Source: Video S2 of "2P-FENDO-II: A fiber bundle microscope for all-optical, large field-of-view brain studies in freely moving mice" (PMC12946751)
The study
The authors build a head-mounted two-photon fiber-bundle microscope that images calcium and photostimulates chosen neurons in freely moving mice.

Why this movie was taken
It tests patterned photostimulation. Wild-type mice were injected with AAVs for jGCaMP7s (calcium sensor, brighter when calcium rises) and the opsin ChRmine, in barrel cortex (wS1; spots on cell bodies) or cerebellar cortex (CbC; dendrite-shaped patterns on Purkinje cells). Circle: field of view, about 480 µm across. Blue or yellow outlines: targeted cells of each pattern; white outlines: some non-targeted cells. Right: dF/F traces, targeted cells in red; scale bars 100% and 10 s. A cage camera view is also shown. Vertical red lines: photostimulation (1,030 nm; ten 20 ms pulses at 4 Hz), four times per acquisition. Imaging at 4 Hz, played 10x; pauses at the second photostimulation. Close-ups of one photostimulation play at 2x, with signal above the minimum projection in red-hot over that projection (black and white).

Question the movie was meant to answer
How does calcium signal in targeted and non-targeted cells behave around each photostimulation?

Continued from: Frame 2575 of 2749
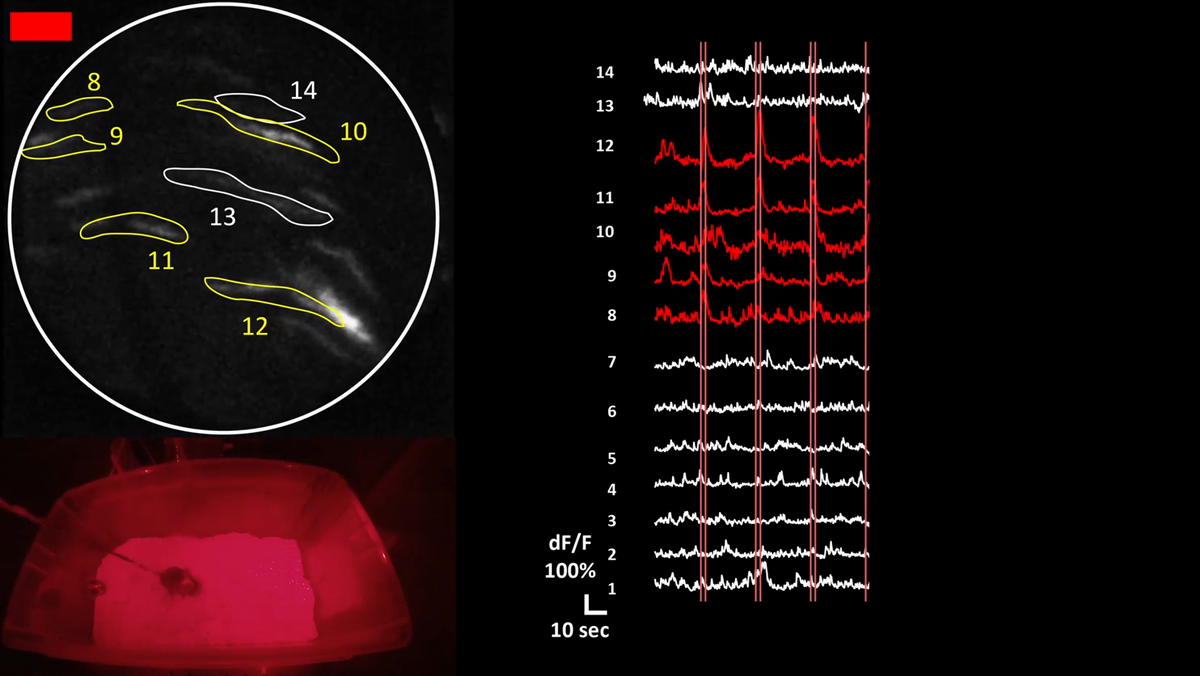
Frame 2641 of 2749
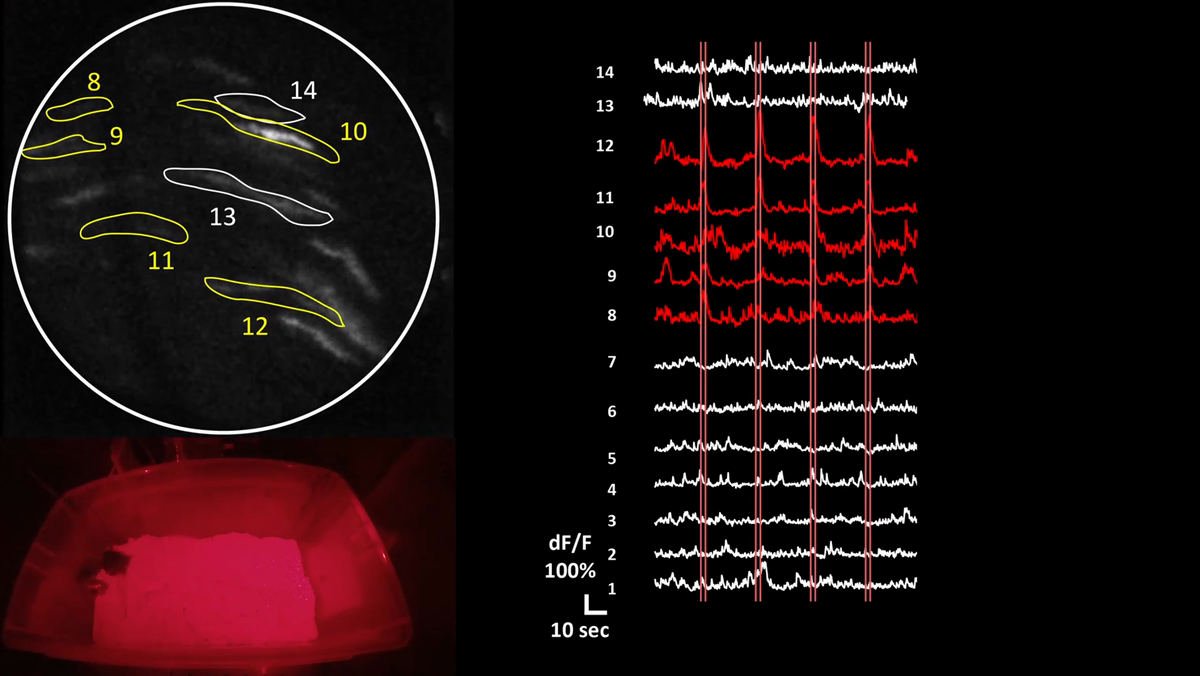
The Purkinje dendrites complete the reversed test: 11 and 12 respond to the fourth train about as strongly as before, so ChRmine drive recurs in both without evident fatigue. In the tissue 11 is already dim about 4 s after train onset, while 12 is still raised and falls over the next few seconds, probably because it carries a larger calcium load. Dendrite 9 also peaks at this train, and 10 again brightens to nearly three times its level, as at the third. The strip at 6's former site beyond 12's outer end brightens before 12 and outlasts it, so it is probably a separate dendrite with its own activity, though stray light or movement-related input could contribute while the mouse runs.

Untargeted 13 brightens in the tissue mainly after the light ends. Its trace starts and stops about 5 s before the others, so it is probably drawn early, and its peak near the first train would also follow the light.

About 20 s later, without light, 9 and 10 rise by roughly 100% and 3 less, probably through climbing-fibre input. Dendrite 10's driven response therefore rides on large ongoing activity.

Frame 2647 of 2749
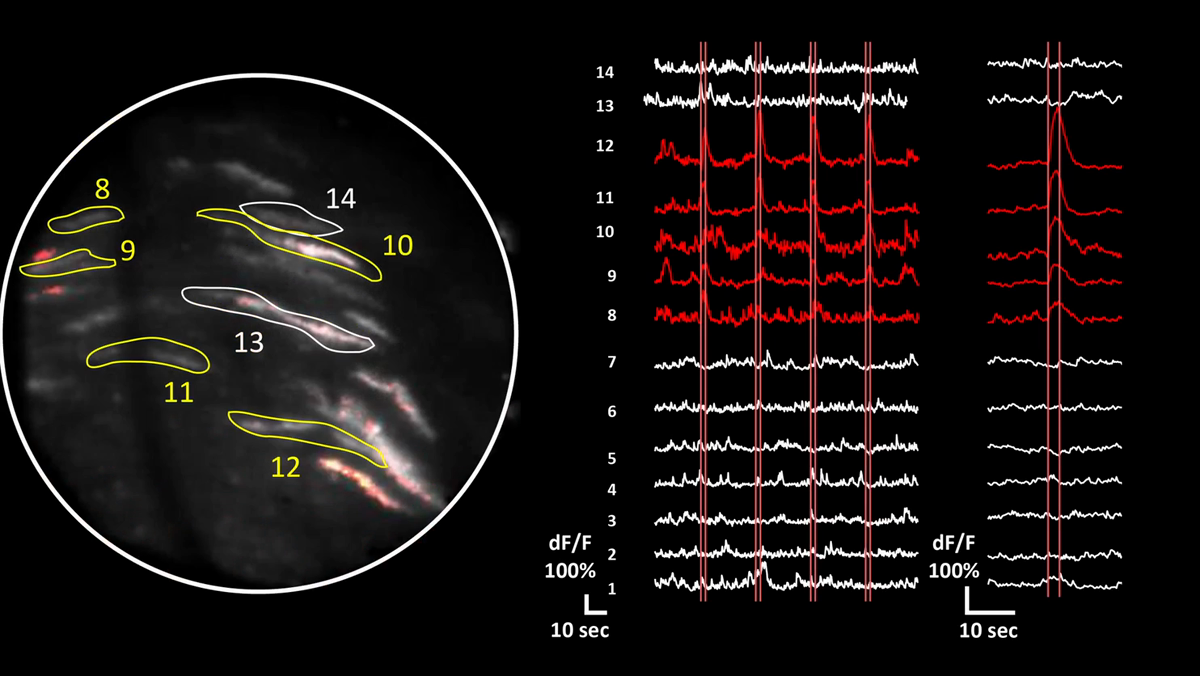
Averaging, again probably over the four trains, shows that all five newly targeted Purkinje dendrites carry a light-locked calcium response. Dendrite 12 rises by roughly 200% dF/F and 11 by about 150%, while 8 and 9 gain less. Dendrite 10 also climbs by over 100%, so it was driven beneath its spontaneous activity. Most peak near the end of the train and fall within several seconds, as expected if ChRmine-driven calcium entry stops with the light and clearance takes over.

Former responders 3 and 6 are nearly flat and 4 keeps only a small bump, completing the reversal. Untargeted 14 also stays flat beside 10, supporting confinement there. Dendrite 13 rises modestly only seconds after the light, perhaps from delayed network or movement-related input.

The tissue is probably shown before a train. The strip beside 12's outer end is already well above minimum while 12 is near its own, again favouring independent activity over a continuation of 12.

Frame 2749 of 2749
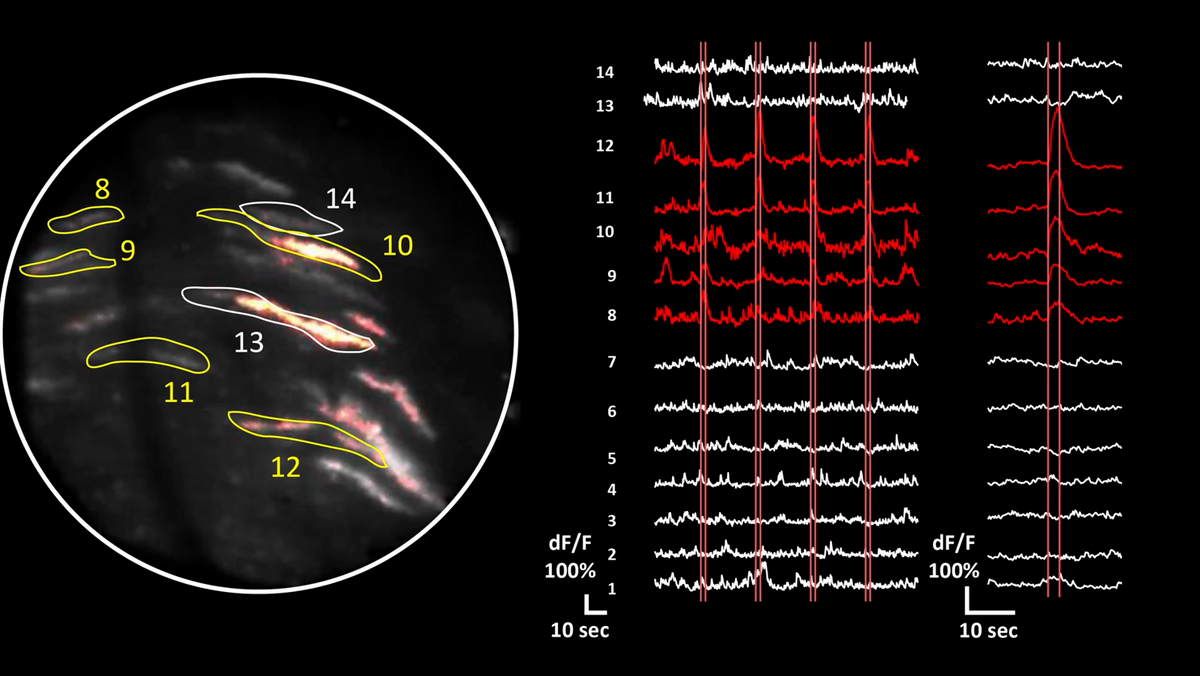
The targeted Purkinje dendrites load calcium in sequence, probably because ChRmine current brings each to its calcium-channel threshold at a different moment. jGCaMP7s rises first in part of 11, then in 8, 9 and more of 10 and 11 while the stimulation marker is on. Dendrite 12 stays near minimum until the end of the light, then brightens strongly along two stretches. Its average, however, climbs from the start of the train as 11's does, and these images are about 1 s apart, so the delay may belong to this trial rather than to a slow build-up in 12.

After the marker goes off, 11 fades first; 8 and 9 then return to minimum and 12 nearly does, whereas 10 stays bright, perhaps through continued spiking. This persistence in the targets also shows that stimulation-light contamination cannot explain their whole signal.

Dendrite 14 stays dark beside 10. The strip beyond 12's outer end brightens before 12 and dims as 12 peaks, further evidence that they act separately. Several unoutlined strips also flare around the start of the light, so ongoing activity or stray excitation remains possible. Untargeted 13 brightens most about 5 s later, matching its delayed average, perhaps through network or movement-related input.

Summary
ChRmine converts patterned light into depolarization, which opens voltage-gated calcium channels directly or through spikes; jGCaMP7s reports the calcium that accumulates. Because entry outpaces clearance during each roughly 2.5 s train, calcium usually peaks near its end and outlasts it.

In barrel cortex, neurons 1–10 were targeted first (frames 229–745), four times about 27 s apart; most responded, cell 10 most strongly at about 30% dF/F, decaying over about 20 s. Light then moved to 11–20 (frames 853–1609). Most responded, typically by only 10–20% dF/F, while former targets lost their locked rises.

In cerebellar cortex, Purkinje dendrites showed large ongoing calcium swings, probably from climbing-fibre input. The first pattern (frames 1609–2131) gave brief rises in 3 and 4 and a variable, often prolonged one in 6. The second (frames 2257–2749) drove 8–12, with 12 averaging about 200% dF/F. Responses recurred while mice moved, mostly without progressive fatigue; dendrite 3 was an exception, falling from about 105% to 50% over four trains.

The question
The movie answers partly: clearly for which cells are driven, less so for why some neighbours respond. Targeted cells usually rise during the train and fall over seconds to tens of seconds, with unequal gains (frames 745, 1351, 2131, 2749). Cortical 2, 8 and 18 responded weakly and dendrite 7 not convincingly. Most non-targeted cells fluctuate independently of light, and their averages flatten. Swapping patterns is the strongest evidence: 11–20 and 8–12 respond clearly only when lit, while 10 and 3 lose their locked rises. Exceptions are small cortical bumps in 13 and 21–23 under the first pattern and in 21 and 26 under the second. Cell 25 rises with adjoining 15, but the two also match without light, so it probably shares 15's signal. Neighbours 24 and 27, about 25 µm from a target, hardly respond. Spillover, shared neurites and synaptic drive remain unseparated for the rest. The brief, flat-topped rises in dendrite 4 may include stimulation-light contamination.

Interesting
1. Calcium persists unequally after light. Cortical 10 and dendrites 6 and 10 stay elevated while others clear. Continued spiking, heavy loads or slow extrusion could explain this. The persistence is well supported, the cause is not; simultaneous voltage imaging or electrophysiology would separate them.

2. Dendrite 6 answers the same train very differently: about 200% dF/F and 8 s long at the first, brief at the second, absent during the third and low but long at the fourth. It began at its outer end in one close-up. Its excitability may set whether depolarization starts regenerative calcium entry. Confidence is low, with four trials and ongoing activity; faster imaging with varied pulse number, and calcium-channel block, would test for a threshold. Dendrite 12's late brightening (frame 2749) is weaker evidence, because its average climbs from the start of the light.

3. Dendrite 13 peaks seconds after the second pattern. Delayed network or movement-related input is possible; confidence is low, since one large event could dominate the average and its trace seems offset in time. More trials, motion tracking and block of synaptic transmission would test it. The strip beyond 12 lies at 6's earlier site. It flared about 15 s after the first two trains and at the fourth, but not clearly with the first three, which argues against consistent driving; the flat trace numbered 6 does not show these flares.

